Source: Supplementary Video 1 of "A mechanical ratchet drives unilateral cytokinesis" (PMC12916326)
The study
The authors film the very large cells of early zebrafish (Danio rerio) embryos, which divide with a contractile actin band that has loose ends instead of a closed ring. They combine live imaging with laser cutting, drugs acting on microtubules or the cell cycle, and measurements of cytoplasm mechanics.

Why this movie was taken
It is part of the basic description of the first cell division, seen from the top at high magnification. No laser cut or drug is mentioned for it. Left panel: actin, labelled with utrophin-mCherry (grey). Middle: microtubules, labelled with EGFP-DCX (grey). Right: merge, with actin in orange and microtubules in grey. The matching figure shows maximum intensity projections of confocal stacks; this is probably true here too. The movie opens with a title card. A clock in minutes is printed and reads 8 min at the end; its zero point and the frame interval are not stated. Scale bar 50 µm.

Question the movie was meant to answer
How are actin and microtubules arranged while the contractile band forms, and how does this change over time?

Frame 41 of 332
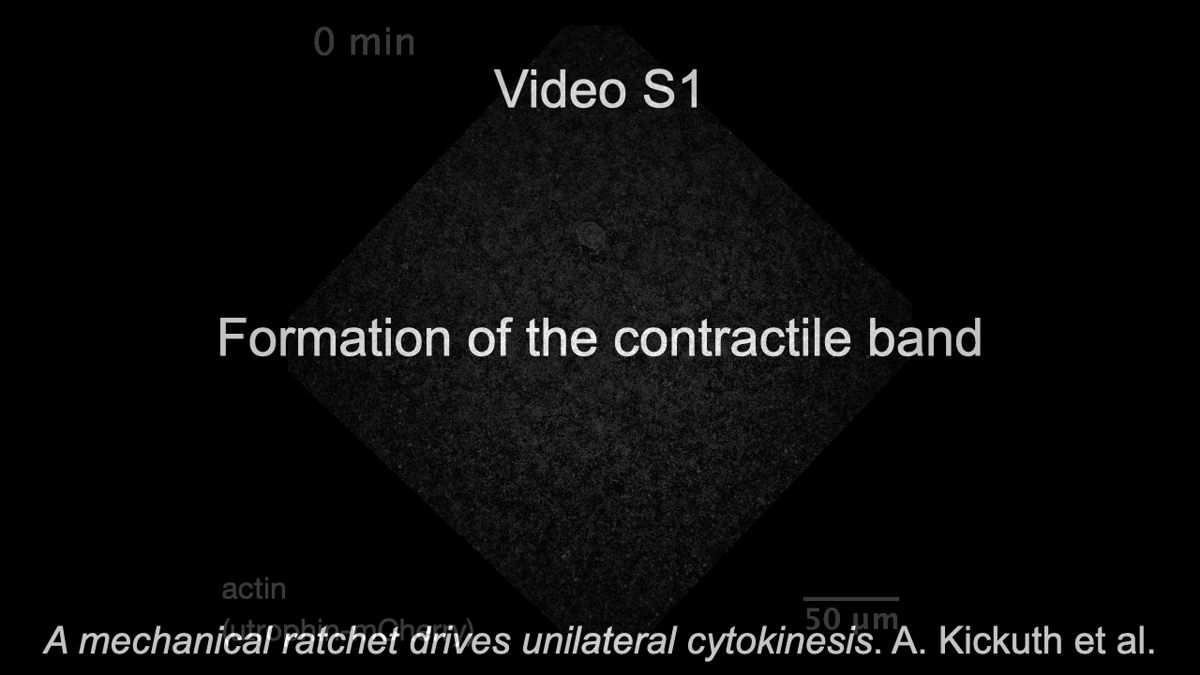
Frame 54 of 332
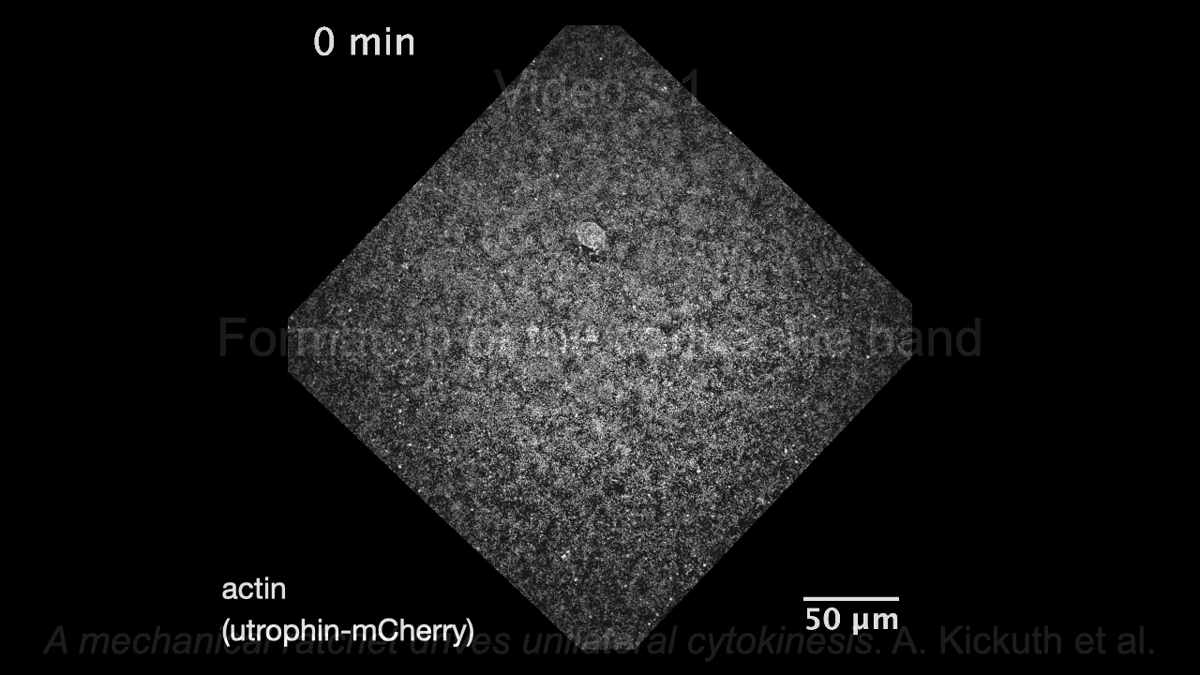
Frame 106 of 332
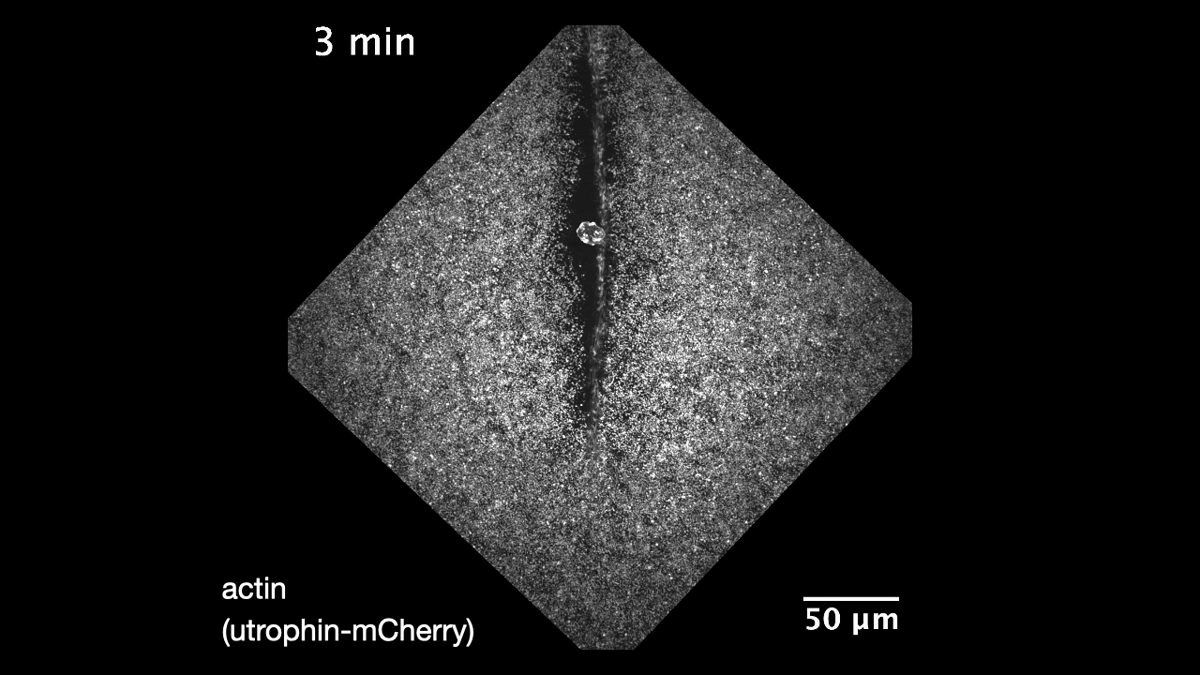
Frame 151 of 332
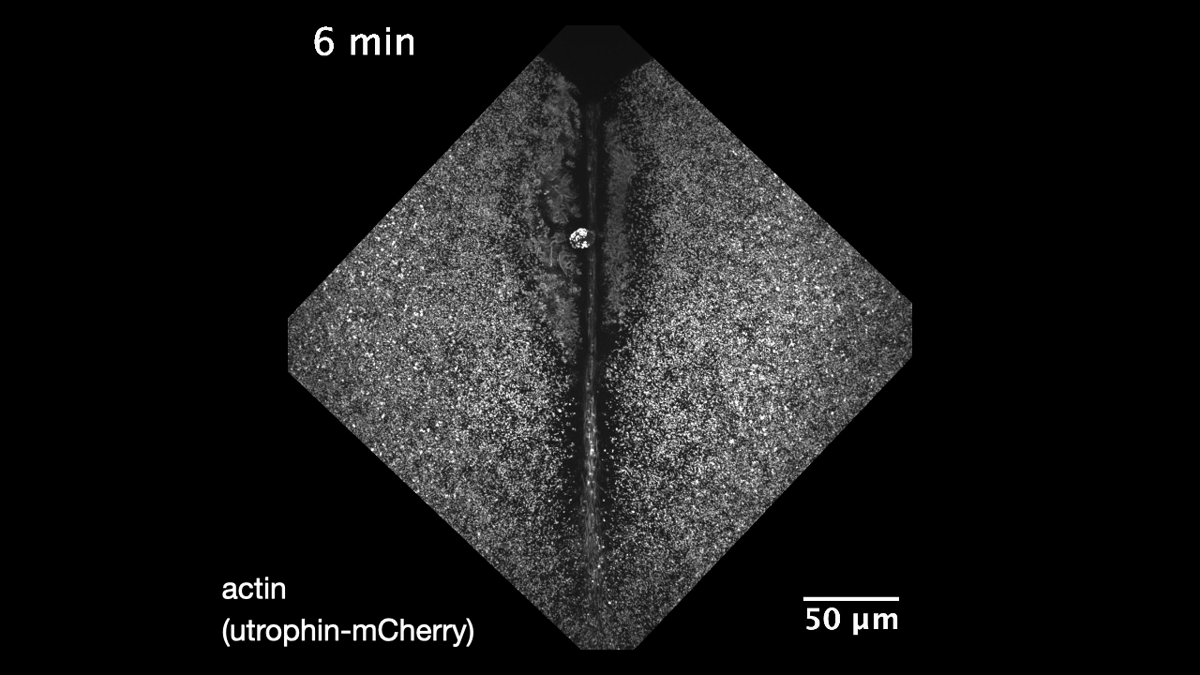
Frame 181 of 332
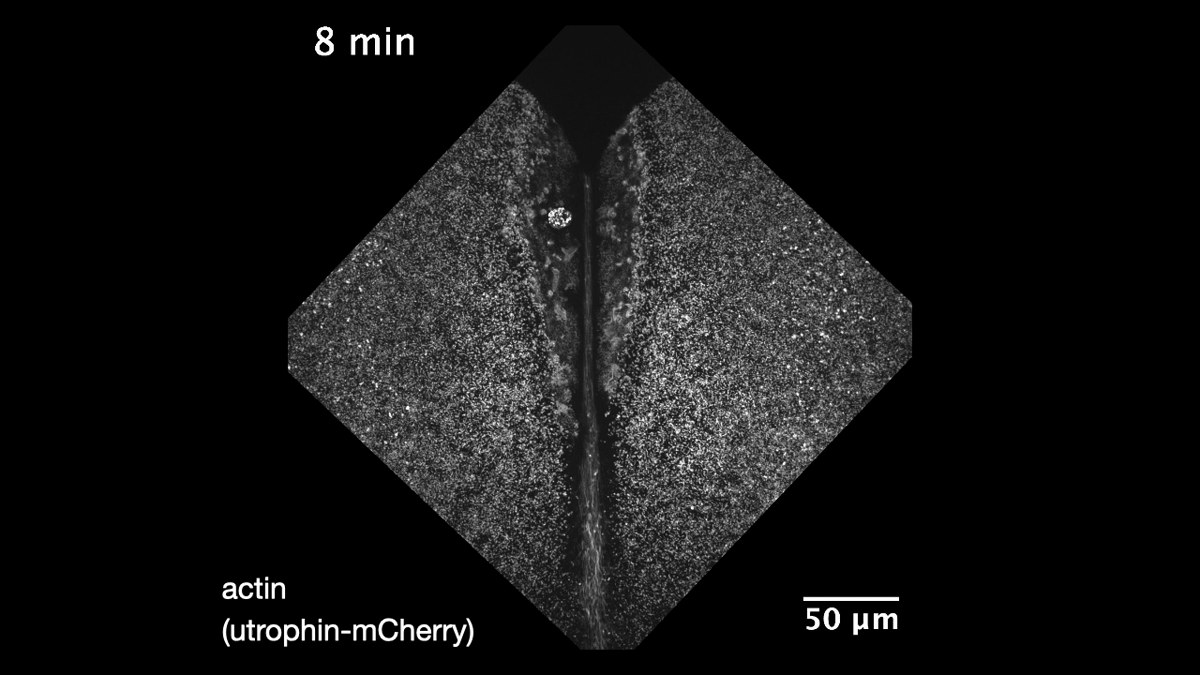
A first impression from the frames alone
Surface actin clears on one side of the band first, then on both. Seen: at 2–3 min the puncta-free strip lies mostly on one flank, so the band runs along its edge, and from 4 min both flanks are cleared. DCX signal remains in the strip (frames 235–262), so simple sinking explains it poorly. The DCX-poor line follows the band, not the centre of the cleared strip. Inference: clearing has its own control, such as asymmetric cortical flow, tearing of a surface layer, or a tilted furrow. A symmetric aster boundary does not obviously predict it.

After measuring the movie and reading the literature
Young division band briefly sits off-centre
In one zebrafish embryo, the patch of surface cleared of actin around the new division band is lopsided in two one-minute images and then evens out, while the band and the microtubule boundary shift about 6 µm sideways and back; whether the shift causes the lopsidedness is untested.

The cause of this pattern is not established. The cortex could not be tracked at one image per minute, and there is no side view of this embryo and no second unperturbed embryo at this resolution. The result is one embryo and two time points.

What is seen: as the first cleavage band forms, actin puncta disappear around it, and at 2 and 3 min the empty strip lies mostly left of the band. The sidedness index is +0.75 and +0.61 and falls to +0.09 at 4 min. At 3 min, 5 of 5 row bands with a sound band position are positive. The difference is of degree: the right flank already has only 47-68% of surrounding actin, against 25-31% on the left. The strip reaches 80-100 µm each way from the polar body, so it is not a local polar-body effect. DCX persists in most of the strip, and the DCX-poor line follows the band, as the first reader said.

The reader inferred that clearing has its own control. A simpler account is available. The DCX line lies at 590 px at 1 min; line and band then move to about 601 px at 3 min, about 6 µm, and return to about 591 by 6 min. At 2-3 min the strip is centred at 588-589 px, close to the starting line. Symmetric clearing about the first aster boundary, with the band later displaced inside it, would give uneven flanks. I put this at 40%.

Several measurements speak against it or limit it. The strip centre moves to 593 at 4 min and 597 at 5 min, so it is steady for two images only. Sidedness is greater at the smaller offset. At 6 min an offset of -3.1 µm goes with no sidedness, although actin patches disturb that value. Strip centre and sidedness share one profile, so only the match with the 1-min line is independent. The polar body moves by a different amount from the band. A tilted furrow (25%) or true one-sided clearing (20%) remain possible.

There are 0 clear repeats in 5 movies, by eye. Video 4 is near-symmetric, Video 6 has only small local biases, Video 5 is confounded by its obstacle; all three are treated embryos.

The paper describes a surrounding depleted zone, shows this lopsided stage uncommented in Fig. 1b and Supplementary Fig. 1c, and plots a near-symmetric mean for four embryos. The offset itself was not found in five searches. It is a minor, possibly geometric, single-embryo observation.

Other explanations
1. True one-sided clearing or asymmetric cortical flow, about 20%. For: the left flank is darker at 2-3 min and refills first; the deepest clearing lies left of the starting line. Against: the right flank is already thinned at 3 min; Video 4 looks near-symmetric. Flow is untestable here: actin correlations 0.18-0.38 with inconsistent vectors.
2. Tilted furrow or sloping surface seen in projection, about 25%. For: it would displace band and DCX line together, and no side view of this embryo was found. Against: actin in the strip is near the display floor while DCX persists, and a fixed tilt does not predict a reversal; a changing tilt could.
3. The cortex moved and the band did not, about 10%. The polar body is a poor landmark: 593, 599.5, 592, 595, then 579 px at 1-5 min; between 4 and 5 min it moved about 16 px while the band moved about 6.
4. Tearing of a surface layer, under 5%. Bright lines edge the first dark slit at 1 min; the paper's cortex cuts do not open.
5. Noise, repeated frames or panel misalignment, under 5%. The strip-versus-band offset is within one channel. The actin panels register at 0.87, but the actin-to-DCX panel offset was set from panel edges, and its polar-body check disagreed by up to 12 px at 0 min and 7.5 px at 2 min. DCX and band agree within about 1 µm at 4-6 min.

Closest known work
Nearest, opened: PMC12916326, the source. Same: actin-depleted zone around the band, and an image of the lopsided stage. Left as new: the measured transient offset between strip and band in one embryo.
PMC5498032, opened by keyword passages only: actin cortex and myosin-1 in early zebrafish furrows; no lopsided clearing in the passages read.
Not opened, search openings only: PMC13640693 (midplane fluidization and directed flows in large cells; possibly relevant to sideways shifts), PMC7759381 (asters and F-actin move together in frog extract), PMC6803361 (load changes cortical flow in C. elegans cytokinesis), PMC2686166 and PMC3630083 (zebrafish furrow mutants). Five searches are not exhaustive.

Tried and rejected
Cortex tracking failed in actin (0.18-0.38); DCX correlations were higher on the right but the flanks disagreed. Two band finders jumped to cortex bumps in some rows at 2-3 min; the final one searched within 8 px of the DCX line, so band and DCX positions are not fully independent, though the DCX-free tracer agrees at 3-5 min in most rows. Polar body rejected as a landmark and as a registration check. A fixed clearing throughout was rejected because the zone centre moves after 3 min. No sidedness index was run on Videos 4-6 and the call limit is reached.

